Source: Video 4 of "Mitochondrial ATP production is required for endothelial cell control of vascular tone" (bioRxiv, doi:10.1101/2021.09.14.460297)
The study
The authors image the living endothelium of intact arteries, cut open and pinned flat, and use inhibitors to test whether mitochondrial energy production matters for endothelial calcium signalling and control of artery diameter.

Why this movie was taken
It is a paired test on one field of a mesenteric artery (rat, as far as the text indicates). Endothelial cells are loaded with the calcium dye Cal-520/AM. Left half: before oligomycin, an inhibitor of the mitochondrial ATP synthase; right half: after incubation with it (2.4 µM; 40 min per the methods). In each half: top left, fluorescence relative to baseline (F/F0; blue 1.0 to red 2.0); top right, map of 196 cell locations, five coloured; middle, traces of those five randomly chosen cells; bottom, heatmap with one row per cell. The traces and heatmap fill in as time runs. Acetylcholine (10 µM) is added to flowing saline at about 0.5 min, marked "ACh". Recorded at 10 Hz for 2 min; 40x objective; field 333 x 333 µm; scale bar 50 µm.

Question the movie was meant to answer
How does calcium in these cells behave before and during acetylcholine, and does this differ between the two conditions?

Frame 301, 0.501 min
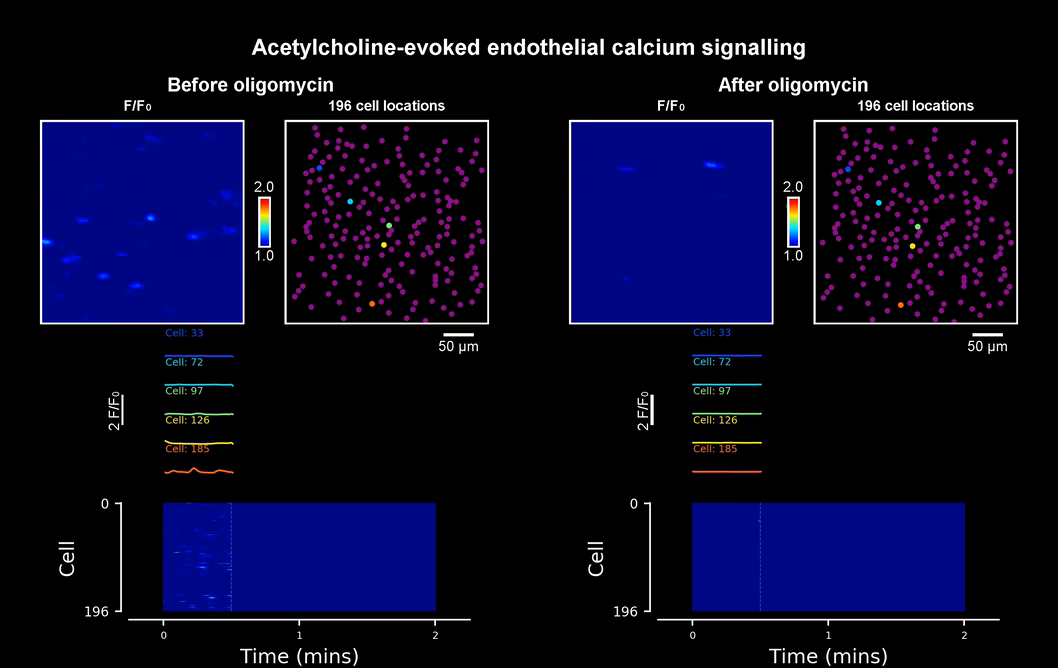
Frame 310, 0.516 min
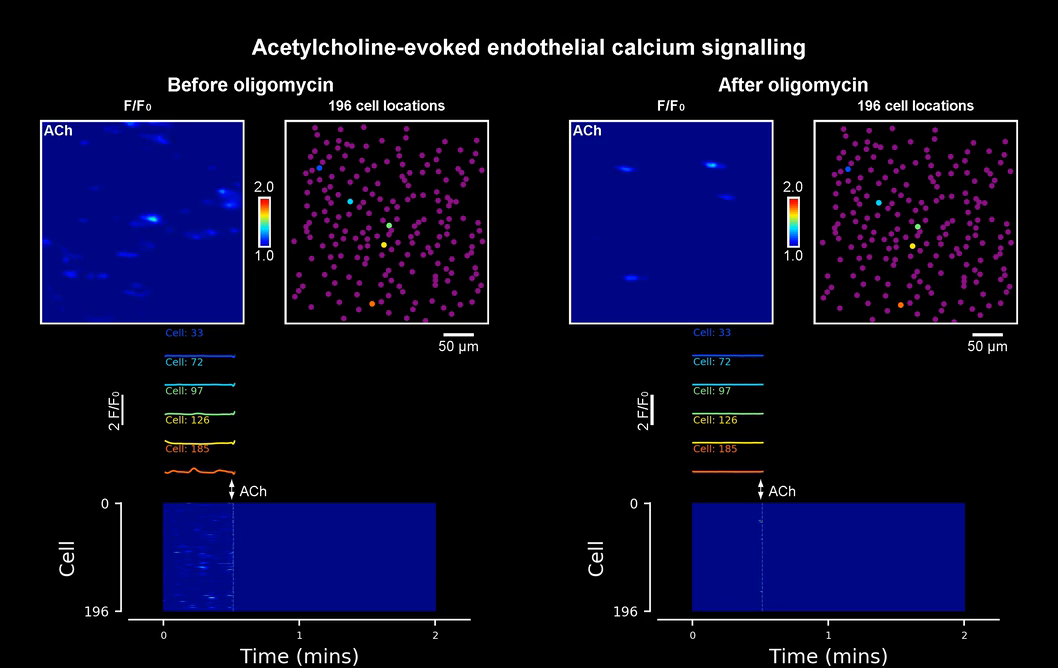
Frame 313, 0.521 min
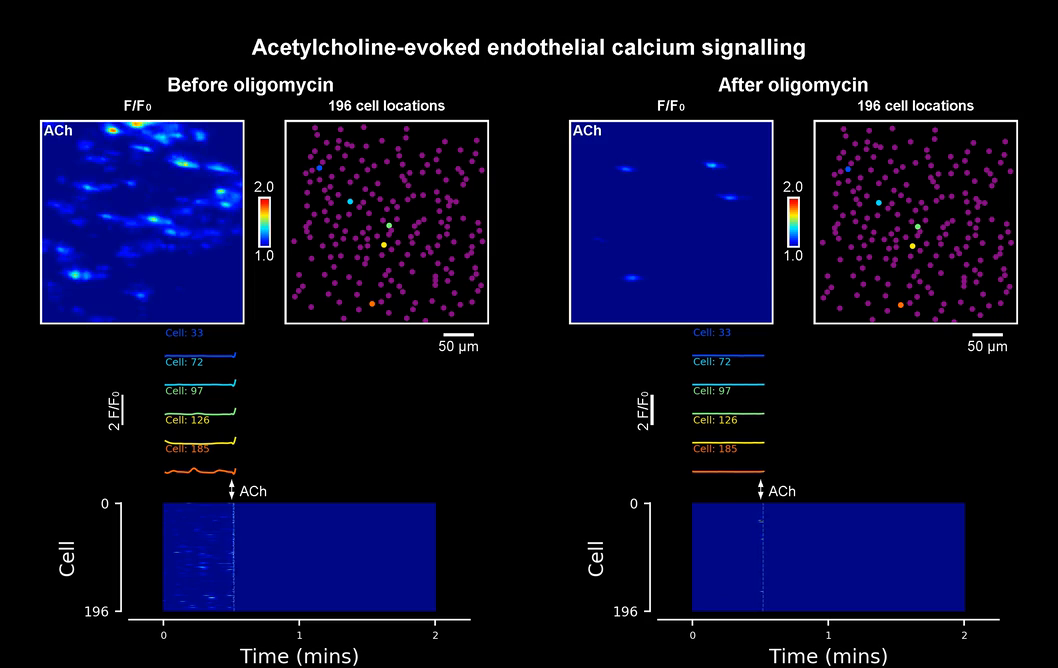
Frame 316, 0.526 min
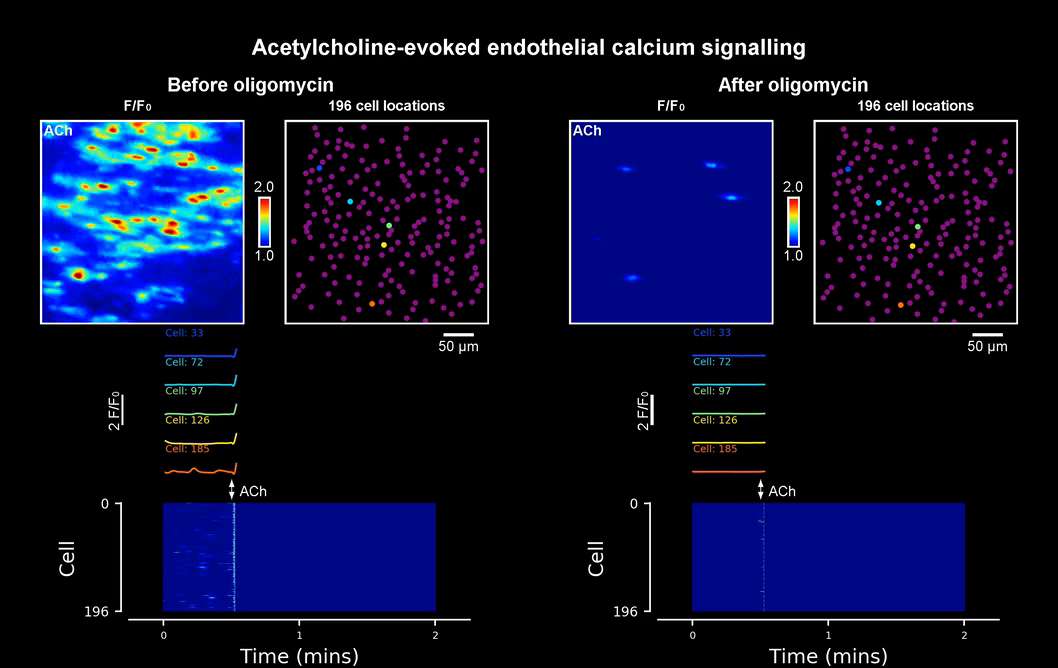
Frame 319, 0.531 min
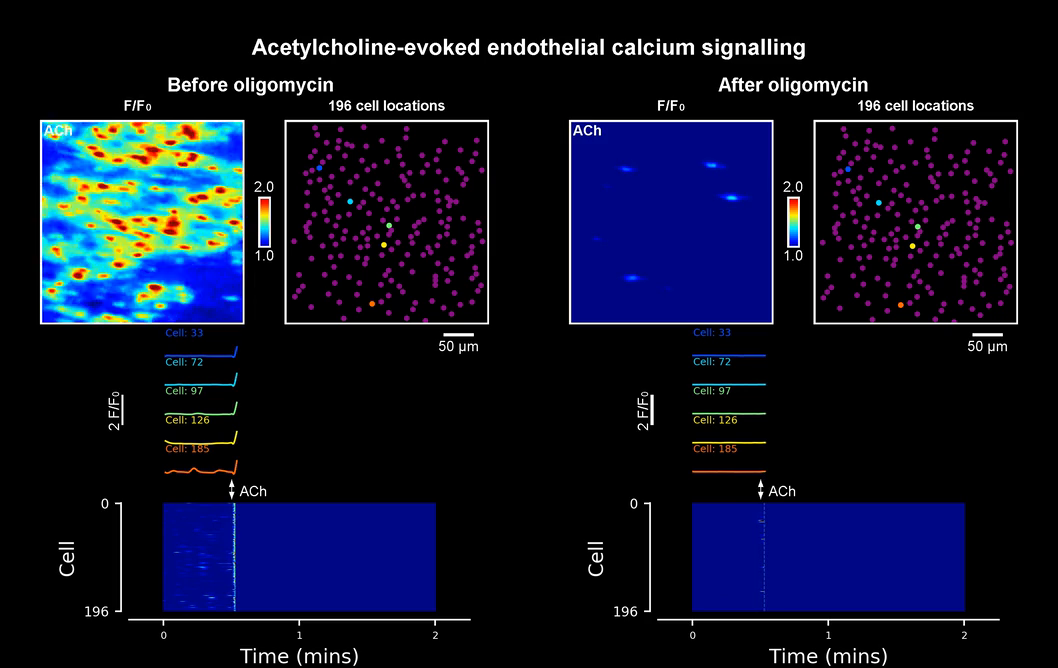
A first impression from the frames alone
The earliest acetylcholine responders after oligomycin are mostly not the early responders before it, although they start at about the same time. Seen: at about 0.50 min isolated cells switch on in both halves, so the first response is not obviously delayed by oligomycin; recruitment of the remaining cells is what fails. By eye, of the four clear responders after oligomycin (two toward one edge, one to the side of them, one toward the opposite edge), only the last lies close to a cell that was also early before oligomycin. The other three sit where no distinct early response was visible in the control. Established: endothelial cells differ stably in acetylcholine sensitivity in intact arteries. Inference: if sensitivity alone decided who responds, the same cells should lead in both runs. A reshuffled order would suggest that survivors are chosen by another property, such as residual ATP, glycolytic capacity or store content.

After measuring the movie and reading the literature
Oligomycin survivors were often the sensitive cells before
In one rat artery, 13 of 22 mapped cells that still answered acetylcholine after mitochondrial ATP synthesis was blocked came from the quarter that answered earliest before the drug (about 5-6 expected by chance), so the apparent reshuffle seen in the first four cells does not hold across the field, although nobody has yet shown how much the order changes without the drug.

First the limit: no movie repeats acetylcholine with vehicle, so nobody can say here how much the order of responding cells changes without the drug. There is also only one intact artery.

When mitochondrial ATP synthase is blocked, almost all cells in this field stop answering acetylcholine, but a few still do. The first reader saw that the first four were mostly not lit at the same moment in control, and suggested that survivors are chosen by something other than sensitivity.

The eye-level observation is partly right. Four cells lead after oligomycin, rising at frames 297-309, and only one of four was lit before the control wave. But the control spots of that moment are a poor reference: several precede the 'ACh' mark and the brightest fade before the wave, although their number (8) exceeds the usual maximum of 3-4, so some may be a leading edge. Against the wave itself, three of four fall in the earliest quarter of 190 cells (ranks 2, 23, 45; the fourth 97). One of these identities is uncertain, and three of four are below the median in sustained response.

Across the field, 13 of 22 responders come from the earliest control quarter and none from the slowest; 17 of 22 come from the top quarter for flow response, measured in a separate movie of the same cells. Shifting the map in space abolishes this (AUC 0.79 and 0.86 against about 0.50). Several results go the other way: nine of 22 are not early cells, the enrichment shrinks to six of 12 and three of eight at stricter cut-offs, and the order among survivors is not kept. The isolated sheet agrees in sign but weakly once local differences are removed (AUC 0.58-0.61).

What is seen is therefore an association in one field: prior sensitivity predicts survival, loosely. This counts against a wholesale reshuffle. The cause is untested. A reduced margin for IP3 signalling would explain it, but so would better energy supply in the sensitive cells, and the exceptions leave room for a second property.

The nearest opened paper, PMC4836367, already shows fixed sensitivities and repeatable response patterns in intact endothelium. What is left as new is the enrichment after oligomycin. The source paper reports how many cells survive and how strongly (Fig 5; Fig 6; Fig 9; text and PDF), but in what I examined does not test who they are. Interest is modest; the useful follow-up is a vehicle repeat plus single-cell ATP imaging.

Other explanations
1. Selection by residual ATP, glycolytic capacity or store content independent of sensitivity (first reader). For: 9 of 22 outside the earliest quarter, cell 47,54, no within-responder order. Against: AUC 0.79-0.86; 0 of 22 in the slowest quarter. As sole selector about 0.07; as an added factor about 0.35. Untested per cell. Store content was unaffected by oligomycin alone at population level. A metabolic property that itself raises sensitivity would look identical to my explanation.
2. The eye-level mismatch arises from comparing with pre-wave activity. For: spots before the mark, fading by 307. Against: 8 active cells (>1.06) at frames 301-303 exceed the maximum of 3-4 elsewhere, so some may be the leading edge. About 0.7.
3. Spontaneous or flow activity rather than acetylcholine response. Against: no cell above 1.03 until about frame 297; paper Fig 5D shows near-zero basal and flow counts for this artery after drug. About 0.05.
4. Misregistration. Best shift 1 px. About 0.03, except the 75,160 spot, whose identity is uncertain.
5. Loading or optical gain. F/F0 reduces it; raw brightness had AUC 0.49-0.70 in Video 5, as large as onset's at the lowest cut; raw brightness is not available in Video 4. Contribution about 0.2.
6. Uneven acetylcholine arrival. Locally corrected onset AUC 0.81 in Video 4 argues against; Video 5 weakens on correction. About 0.15.

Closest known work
NEAREST: PMC4836367 (opened by passages): intact carotid endothelium; cells have fixed, differing acetylcholine sensitivities, few respond at low dose and recruit others, and the pattern is repeatable on successive applications. Same: sensitive cells remain when drive is weak. Differs: drive lowered by dose, not mitochondrial block. LEFT AS NEW: only that survivors of oligomycin are enriched for early, flow-sensitive cells, in one intact field.
PMC7538703 (opened by passages): ranks cells by time of acetylcholine response; states that different clusters detect different stimuli, which sits uneasily with flow response predicting acetylcholine survival here. No oligomycin.
PMC6341391 (opened by passages): mitochondrial ATP and IP3 calcium signals; store content unaffected by oligomycin alone; no responder matching in passages seen.
PMC9909368 (opened by passages): published version; no responder-identity test seen; glucose removal left acetylcholine dilation unchanged.
PMC5157078 (abstract only): flow calcium responses arise from endothelial acetylcholine, which fits the flow link.

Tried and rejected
Heatmap read-out (196 rows in about 107 px, not separable). Peak control amplitude (saturated). Dot 12,30: on-screen label, removed. Within-responder order: none. Pre-wave control activity (frames 285-307): AUC 0.60-0.63, rho 0.10, p 0.18-0.19. Video 3 flow baseline: AUC 0.51-0.55, no link. Local sustained level: rho only 0.12-0.15, though AUC 0.68-0.77. Partial ranks: onset given flow -0.28, flow given onset 0.19, sustained given both 0.07: the predictors overlap and are not independent lines of evidence. Repeatability of control measures is mixed: Video 2 vs Video 3 flow rho 0.33, flow vs acetylcholine onset -0.58, Video 2 vs flow baseline 0.18, flow baseline vs acetylcholine baseline 0.02. Absolute onset comparison between runs rejected: acetylcholine arrival is not independently timed; two leading cells rise 16-18 frames earlier on the movie clock after drug. Video 5: several leading crossings (e.g. frame 1264) precede the mean rise and may be noise.

